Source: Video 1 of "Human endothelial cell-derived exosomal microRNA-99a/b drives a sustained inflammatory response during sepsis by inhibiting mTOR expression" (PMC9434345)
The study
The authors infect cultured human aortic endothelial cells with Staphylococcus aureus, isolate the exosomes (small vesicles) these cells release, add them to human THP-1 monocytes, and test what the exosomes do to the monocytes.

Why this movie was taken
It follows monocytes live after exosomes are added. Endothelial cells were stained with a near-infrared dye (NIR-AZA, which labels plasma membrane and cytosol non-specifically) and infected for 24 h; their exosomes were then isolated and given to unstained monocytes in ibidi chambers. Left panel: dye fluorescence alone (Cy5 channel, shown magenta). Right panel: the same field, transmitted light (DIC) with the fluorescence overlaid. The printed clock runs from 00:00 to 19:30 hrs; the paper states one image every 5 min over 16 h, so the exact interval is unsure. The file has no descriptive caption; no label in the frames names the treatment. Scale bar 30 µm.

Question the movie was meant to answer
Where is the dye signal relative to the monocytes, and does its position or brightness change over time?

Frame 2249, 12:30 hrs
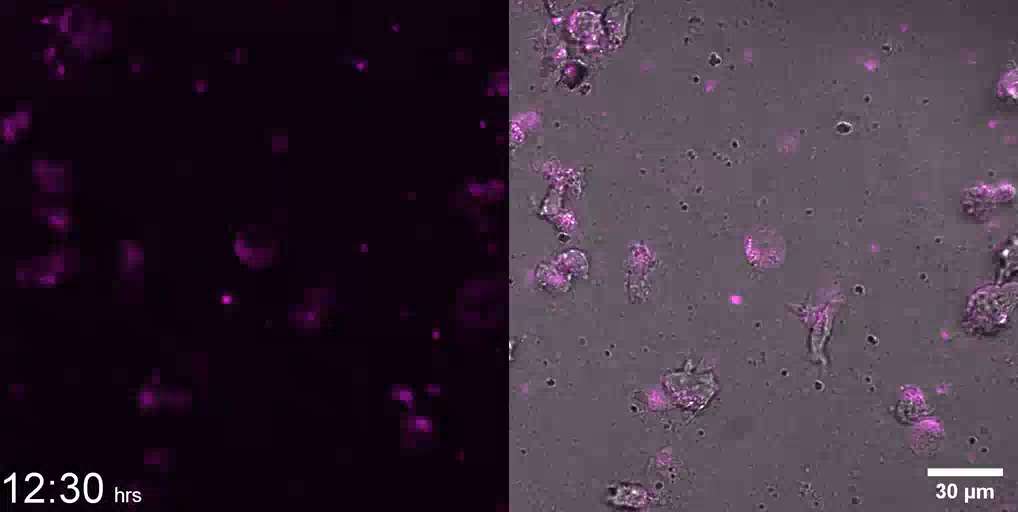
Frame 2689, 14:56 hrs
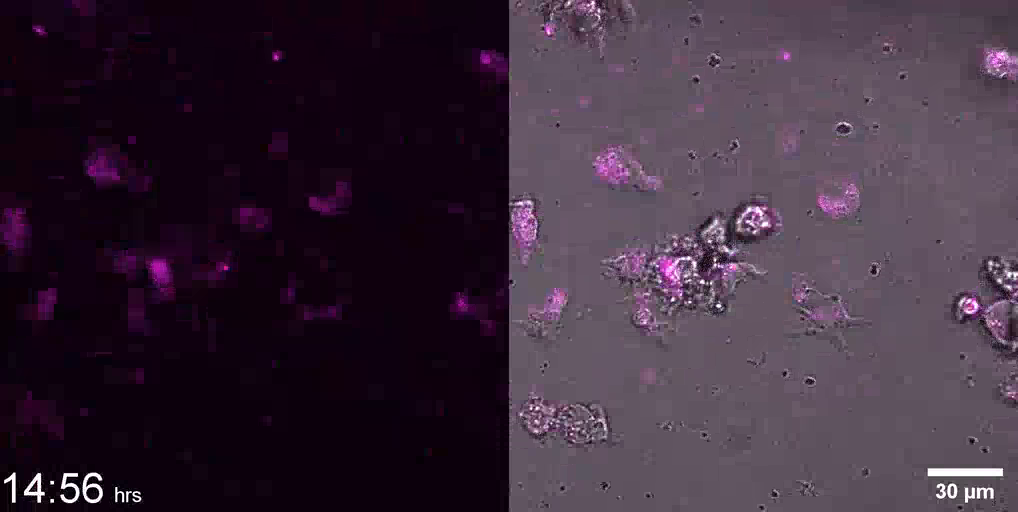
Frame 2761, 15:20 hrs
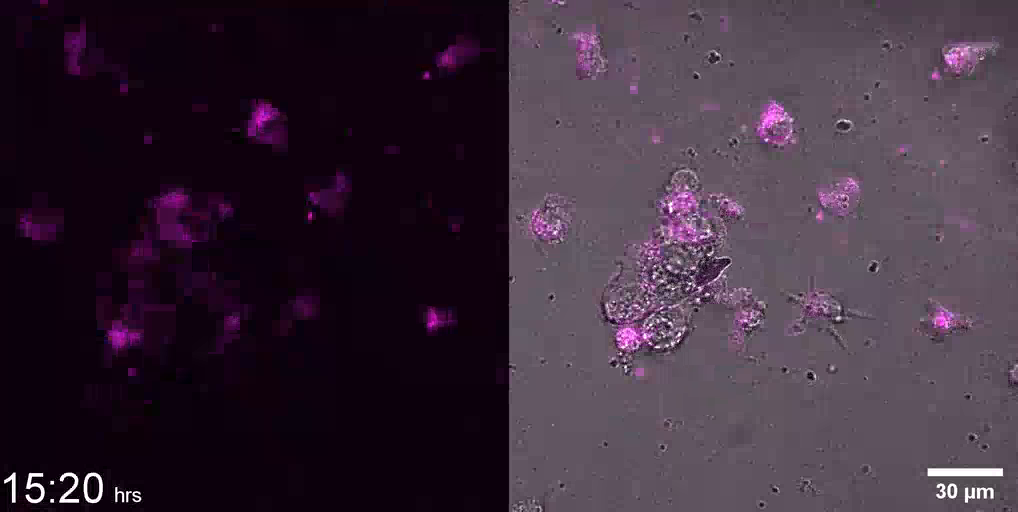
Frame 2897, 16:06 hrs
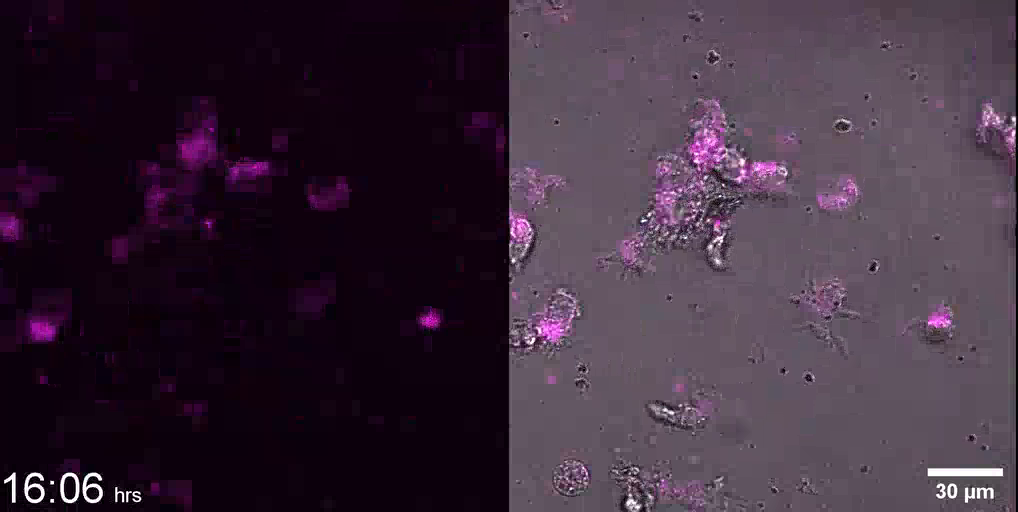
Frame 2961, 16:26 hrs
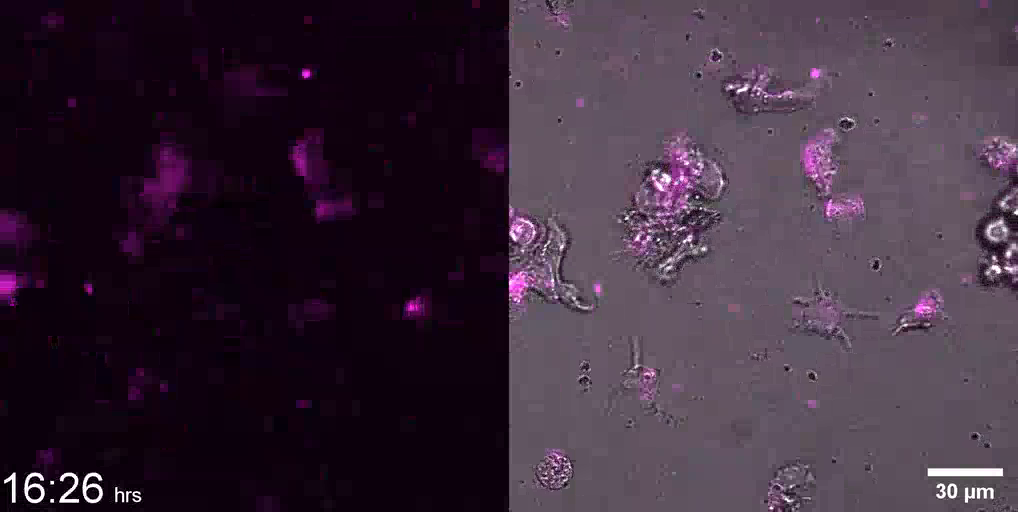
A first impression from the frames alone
The dye crescent may make a slow, mostly one-way turn inside a stationary monocyte. Seen: the crescent lies near the top or upper left at 11:08-11:16, at the lower side at 11:40, left at 12:04-12:16, top at 12:48, right at 13:22, below at 14:30-14:56 and left again by about 15:36. From 12:16 onward the order left, top, right, bottom, left is roughly one clockwise turn in about 3 h of printed time, with pauses and possible small reversals. The cell barely moves from about 13:18. The earlier flatter monocyte goes lower, right, top, upper left, which is the opposite sense. Known: nuclei and centrosome-linked organelles can rotate in other cells through dynein or actin flow. Inference: a persistent turn would mean a sustained intracellular torque rather than random organelle shuffling, and would fit a dye store coupled to a turning nucleus and centrosome. A mobile surface cap is not excluded.

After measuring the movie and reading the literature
Dye crescent swings both ways inside round monocyte
In one flat round monocyte the dye-filled crescent really does swing around the cell for hours, but with large reversals, so a steady one-way turn is not shown; a second cell turned the opposite way more steadily, and two cells are too few to settle it.

The decisive tests cannot be run on this movie: there is no nuclear, membrane or cytoskeletal marker, no inhibitor, no second movie. The one test of direction that can be run did not find a persistent turn in the reported cell, and it is weak.

Two monocytes in this field become flat, round and nearly still, with dye on one side of a clear zone. I measured the dye's angle in every image of the tracked segments by two methods that agree within 6 degrees; synthetic turns of known speed were recovered. In both cells the reorientation is real.

In the reported cell the crescent sweeps about 370 degrees clockwise between 12:34 and 14:46. But the trace also holds four reversals of 73-100 degrees, so 'mostly one-way' with 'small reversals' is wrong. 'Stationary' is only half right: about 200 degrees of that sweep fall while a touching clump moves with the cell and it shifts some 30 um. After it settles the net turn is 113 of 1270 degrees travelled, and the crescent does not return to the left at 15:36. Its largest excursion is ordinary for a random walk with the same steps (p = 0.21-0.36).

That is absence of evidence, not proof of randomness. The test would catch a 50-degree-per-hour drift only 17% of the time, and the drift interval is -133 to +55 degrees per hour. One segment of this cell also spreads faster than diffusion. The second cell turns the opposite way, with correlated steps and a mean drift of 86 degrees per hour (interval 29-184), but its p-values run from 0.005 to 0.11 by method. One biased cell of two cannot carry a claim of sustained torque.

What turns is also open. Granular texture moves with the dye, which suits cytoplasm packed beside an off-centre nucleus, but that is inference. Turning of the whole loosely attached cell is a serious rival: in the second cell, turns are larger when its centre moves (rho 0.36-0.43), more than a synthetic cell turning on the spot shows. Against passive pushing alone, the reported cell reorients by 60-100 degrees with no visible contact, and turning during the clump's passage is not exceptional. A surface cap is untested.

The paper reports only uptake and brightness. Rotation of nucleus and cytoplasm in isolated round cells is established, as in steadily clockwise Caco-2 cells (PMC12387757). What is left is an angle trace in two monocytes whose clock is itself uncertain: a modest, ordinary finding.

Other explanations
1. Persistent intracellular torque (nucleus-centrosome turning), about 20%. For: A (1 of 2 cells) is biased; B's 370 deg sweep; low power in B. Against: B's reversals, which meet the reader's own refutation test; opposite senses; B's drift interval spans zero; A's p-values run 0.005-0.11.
2. Turning of the whole loosely attached cell body, partly passive, about 25%. For: a round outline cannot reveal it; the clump touches and displaces B during the fastest part of the sweep; in A, bigger centre displacement goes with bigger turns (rho 0.36-0.43, p < 0.001), while a synthetic cell turning on the spot gave only rho 0.19, p = 0.12; dye-free-sector texture in B2 follows the dye in 43 of 108 pairs that beat the null (rho 0.59), though crescent horns may leak in. Against: reorientation without contact; contact index does not predict turn size (rho -0.01 to -0.16, p > 0.1); B displacement relation weak (rho 0.12-0.25, p 0.08-0.23); turn rate during clump passage is not exceptional (7.4% of equal windows are as large, and the largest window starts at frame 2239, overlapping the approach); A's dye-free sector gives rho 0.29, p = 0.12, and B1 only 2 of 34 usable pairs.
3. Mobile surface cap: cannot be tested in one plane without a membrane marker (about 5%).
4. Artefact: rejected for the reorientation by synthetic controls and two estimators. Identity swap between A and B: both are visible together in frames 1699-1879.

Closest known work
Nearest: PMC12387757 (opened). In singly isolated Caco-2 cells nucleus and surrounding cytoplasm rotate together at about 50 deg/h, always clockwise (no counter-clockwise cell), for over 8 h; actin and myosin II needed, microtubules not; dorsal beads rotate too. It cites nuclear rotation in fibroblasts and melanophores. Same: contents turning in round non-migrating cells. Different: THP-1 monocytes, large reversals, both senses, no marker. What is left as new: only an angle trace in 2 monocyte-line cells.
PMC10942803 (opened): static organelle positions in myoblasts; its introduction lists rotation of cytoplasm, nucleus, cytoskeleton and cell as known.
PMC7890359 (opened): no match for rotation.
PMC10930391 (abstract opening only): vesicle uptake by monocytes.
Ten searches found no dye-crescent or nuclear rotation trace in monocytes; dynein-driven nuclear rotation papers recalled from memory were not found and remain leads.

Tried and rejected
First tracker lost the cell before frame 2287 and was re-seeded. It sat off-centre in 1975-2029 and was replaced by a new fit. Frames 1939-1957 and 2269-2275 are gaps; the second is joined by nearest angle, which is an assumption. The 09:50-10:44 segment is not in the excursion test because of the first gap. My earlier wording 'random walk' and 'steps have no memory' is withdrawn: the test is underpowered and one B segment is faster than diffusive. Contact index: no relation to turning. Dye-free texture as nucleus or whole-cell marker: mostly inconclusive. Edge dot as a cell landmark: it is substrate debris.

